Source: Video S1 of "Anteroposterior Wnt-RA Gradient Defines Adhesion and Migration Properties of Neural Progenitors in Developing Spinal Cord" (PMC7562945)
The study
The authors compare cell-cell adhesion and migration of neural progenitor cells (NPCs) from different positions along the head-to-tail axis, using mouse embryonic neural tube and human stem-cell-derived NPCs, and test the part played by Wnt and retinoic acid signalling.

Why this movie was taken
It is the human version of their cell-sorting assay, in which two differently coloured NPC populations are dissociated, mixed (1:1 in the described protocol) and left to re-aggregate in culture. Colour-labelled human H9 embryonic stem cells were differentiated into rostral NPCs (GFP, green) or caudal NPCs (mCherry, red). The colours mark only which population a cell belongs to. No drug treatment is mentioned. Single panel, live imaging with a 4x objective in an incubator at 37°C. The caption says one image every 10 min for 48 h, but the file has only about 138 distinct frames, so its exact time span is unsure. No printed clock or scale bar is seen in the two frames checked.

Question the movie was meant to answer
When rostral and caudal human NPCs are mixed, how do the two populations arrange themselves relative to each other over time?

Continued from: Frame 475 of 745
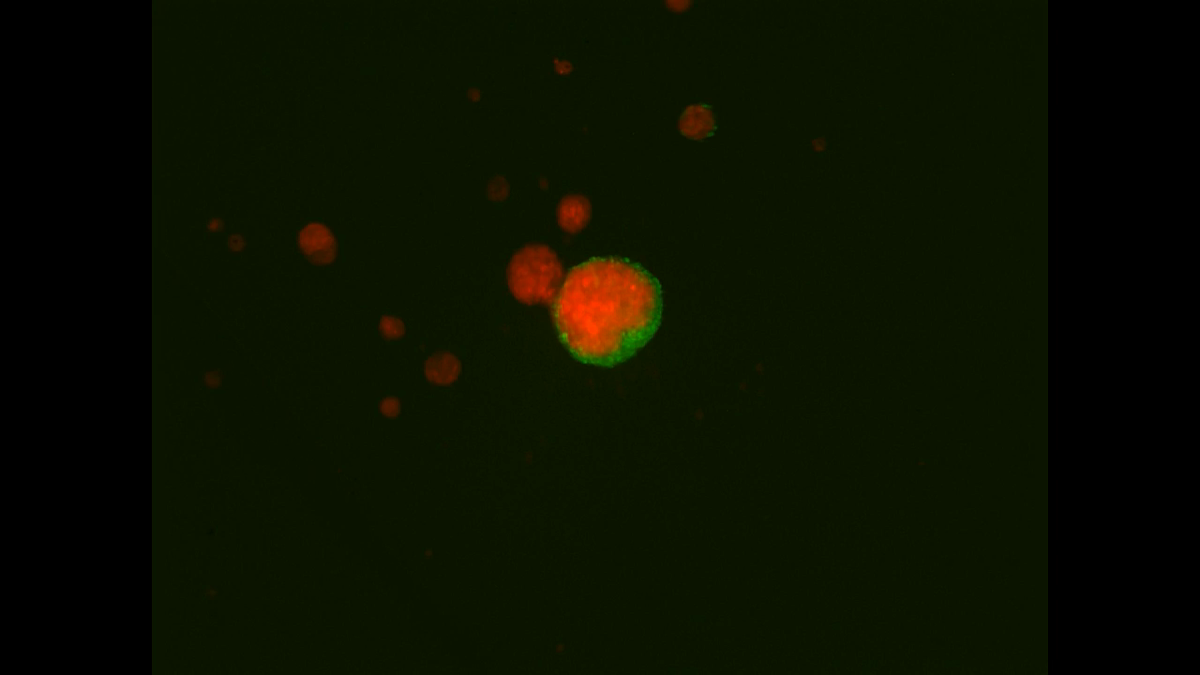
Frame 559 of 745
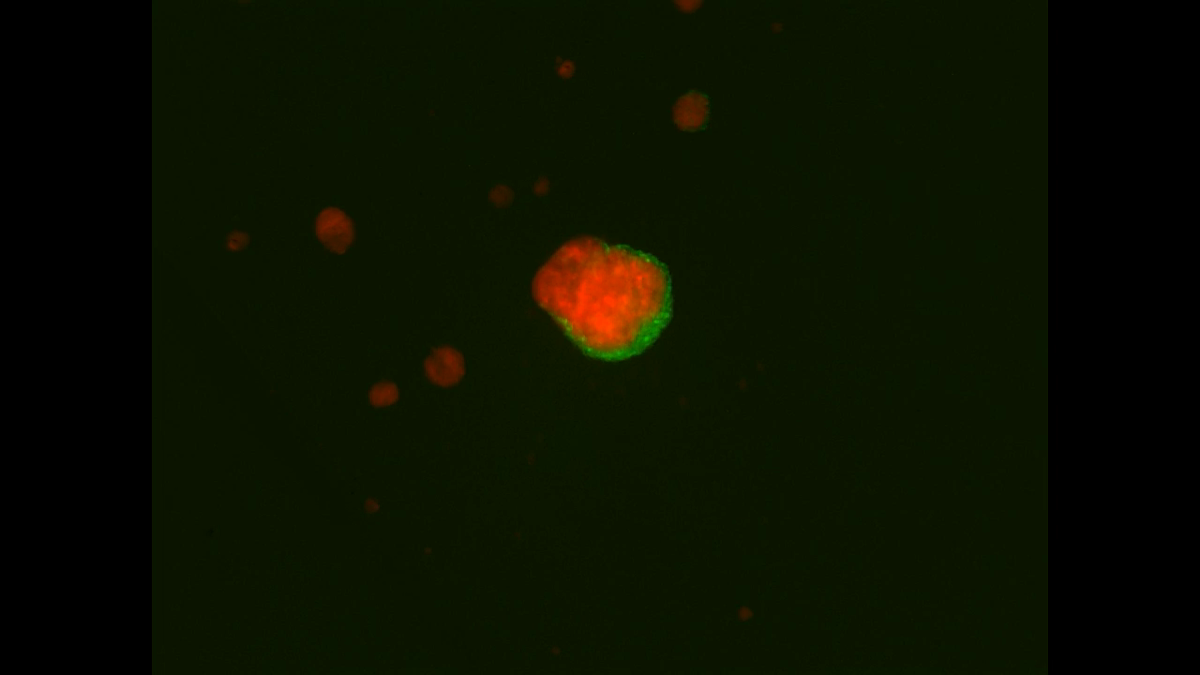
The caudal progenitors now fuse through the thinly covered flank, so a thin rostral layer does not block caudal–caudal joining. At first a fine GFP line still runs along the seam and mCherry dips there. The line fades and the dip fills by roughly the middle of the interval, while the neck opens and the sphere sinks into the aggregate. GFP stays bright at both edges of the contact, with a bright spot at its lower corner. Rostral cells were therefore probably pushed aside toward the edges as caudal cells met, though some could be buried or have moved out of focus.

A second, smaller caudal sphere lands in the cleft above and merges, until both form one broad lobe. The lobe's dimmer mCherry still marks it off, so its cells have joined but not visibly intermixed. This sets envelopment back, because the added caudal surface is bare: the rim stops at both edges of the lobe. Rostral spreading is evidently slower than fusion.

Away from the aggregate, small caudal clumps meet in pairs, fuse and round up sooner than the large lobe, as expected if tension-driven rounding takes longer in larger tissues. The mixed aggregate keeps its GFP cells peripheral.

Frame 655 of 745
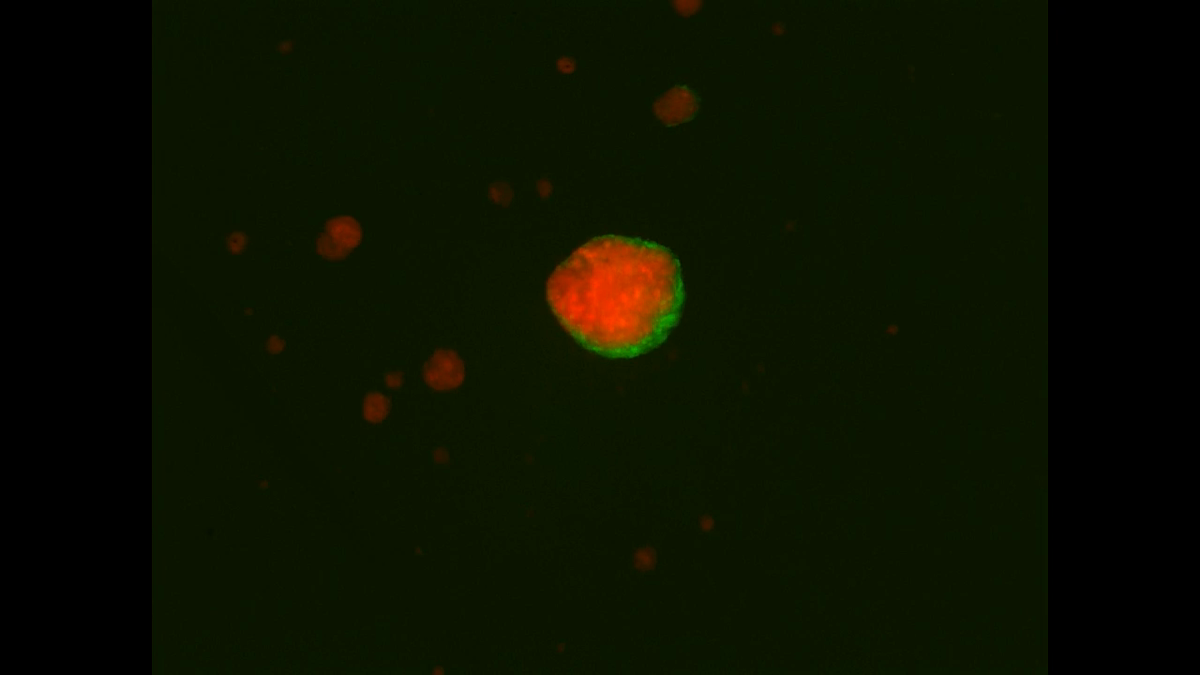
The caudal progenitors are finishing their fusion, and the rostral cells resume spreading over the surface this added. The cleft between the new lobe and the older caudal tissue fills mostly in the first half of the interval. Slower rounding then leaves only a blunt point at the outer end of the lobe, as expected when tension-driven flow follows quick adhesion. The lobe's dimmer mCherry evens out and its seam fades, so caudal cells may be mixing across it, although thicker tissue after rounding would also look brighter.

The GFP rim, which had stopped at the cleft, now runs thinly over the top onto the lobe's shoulder, while the opposite crescent narrows slightly. Rostral cells are therefore probably being drawn from the cap into a thinner layer, partly reversing the earlier setback. The lobe's tip remains bare, so envelopment is still incomplete.

The mixed aggregate changes shape but keeps its GFP cells peripheral. A distant caudal aggregate becomes two-lobed and stays so, from either slow fusion or overlap in depth.

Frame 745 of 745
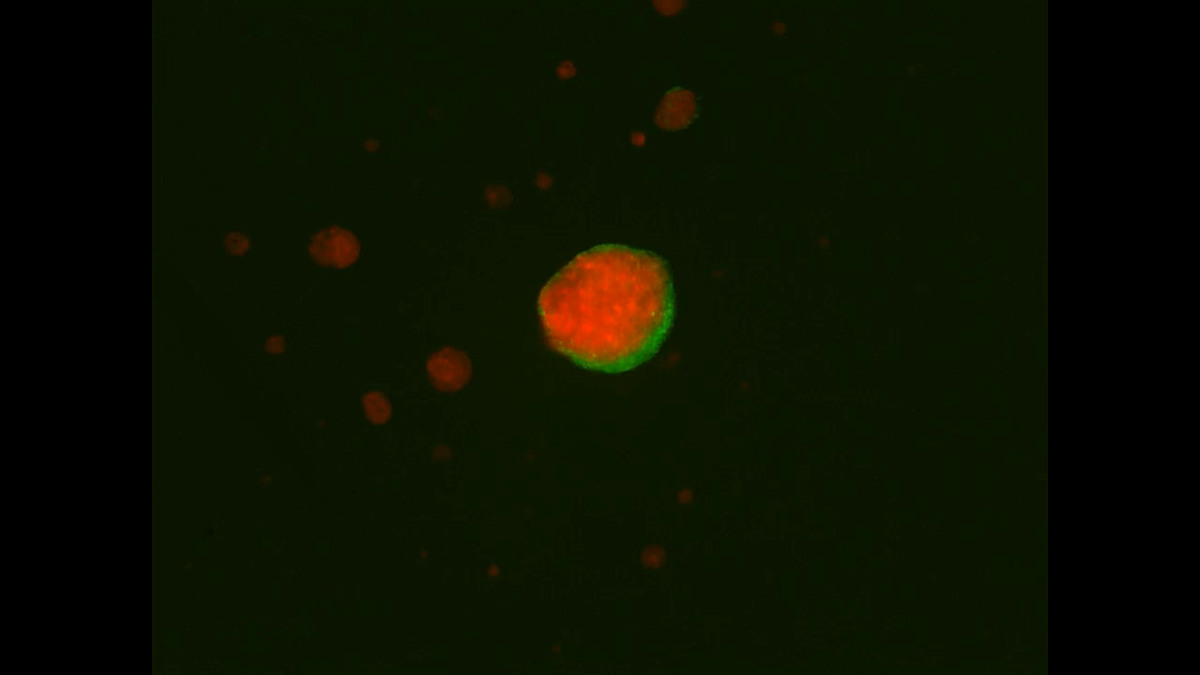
The rostral progenitors now extend their thin layer around the outer end of the added caudal lobe, bringing the aggregate close to a caudal core in a rostral shell. The fine GFP rim reaches the lobe's tip early in the interval and then persists there, while the tip blunts further without becoming fully round.

Envelopment does not advance everywhere. The flank just below the tip has a GFP edge at the start, but mCherry tissue gradually bulges past the GFP spots and leaves a short, nearly bare stretch by the end. Caudal tissue probably pushed through or stretched the thin layer there as the lobe rounded, although slight turning could have brought a gap into view. The thick crescent persists opposite, so the shell is lopsided and unfinished.

Caudal tissue keeps fusing elsewhere: a small clump joins its larger neighbour early and is soon absorbed into a sphere. The distant two-lobed aggregate becomes a single oval, which favours slow fusion over simple overlap, though it may also have turned. The mixed aggregate keeps GFP at its edge.

Overall, the populations adhere yet stay segregated, consistent with more cohesive caudal cells. Because they began largely apart, this mainly shows envelopment rather than sorting from a full mixture, and cannot separate adhesion from cortical tension or motility.

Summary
Neural progenitors adhere through cadherins while actomyosin contracts their cortex, so mixed aggregates probably rearrange to lower surface and interfacial tension. Times are frame numbers, because the real duration is uncertain: about 138 images would span roughly 23 h at the stated 10 min. At frame 1, rostral cells already form one compact mass, while caudal cells lie in many scattered clumps. By frame 49, clumps have gathered, probably by passive transport, and attached to the rostral mass with sharp borders. By frame 115, the two populations share one outline but keep separate territories. Caudal lobes and an arriving sphere then fuse into one domain by frame 247, and the rostral mass thins into a cap. From 247 to 439, rostral cells extend a thin rim from both ends of the cap, raising the GFP-edged share of the outline from about half to nearly all. Another large caudal sphere lands on the thinnest part of the rim by 475. A GFP line between the two caudal tissues then fades, and they fuse by 559, adding bare surface. Rostral cells spread over most of it. By 745 a caudal core sits in a thin, lopsided rostral shell with a short bare stretch below the lobe's tip.

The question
Mixed rostral and caudal progenitors adhere to each other but stay segregated, with caudal cells in the interior and rostral cells spreading around them. Frames 49 and 115 show contact without clear mixing, 247 to 439 the change from cap to rim, and 745 the near-complete envelopment after the caudal addition. A small mixed aggregate also keeps rostral cells at its edge (343–745). The movie answers the question partly. The final arrangement is clear, but the populations were largely apart at frame 1, so sorting from a full mixture is not shown. Higher caudal cohesion is an inference. In mouse stem-cell aggregates, less adhesive cells can envelop more adhesive ones, but differentiated cells can also take the surface regardless of adhesion [PMC3925315]. High tension at contacts between unlike cells can also keep tissues apart [PMC5537356]. One large aggregate in a 2D view cannot separate these causes or motility. Weak, diffuse GFP over the caudal domain could be cells above or below, blur, or hidden mixing.

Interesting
1. Rostral cells begin as one mass while caudal cells are scattered (frame 1), although caudal cells later occupy the core. Aggregation speed and final cohesion may be separate properties, or dissociation may have differed. Confidence is low. Filming pure populations from single cells and measuring aggregate surface tension would test this.

2. Caudal tissue fuses through a thin rostral rim: a GFP line lies in the seam at 475 and is gone by about 520. Caudal–caudal adhesion may displace rostral cells from a contact, so a thin layer delays fusion at most, while a thick one might block it. I am fairly confident that the line fades, but not that it lay between the tissues in depth. Caudal spheres could be placed against bare, thin and thick regions, with confocal imaging of the seam.

3. The large caudal sphere grows by about 38% in projected area between 103 and 463, before touching the aggregate and without a large merger. Its mean mCherry brightness does not fall. Total GFP in the main aggregate also rises while the cap thins, which argues against rostral cell loss. Proliferation could therefore be enlarging both populations during envelopment, but flattening, tiny mergers and rising reporter expression are alternatives. Confidence is low to moderate. Nuclear labels, EdU, a death marker and 3D cell counts would distinguish them.

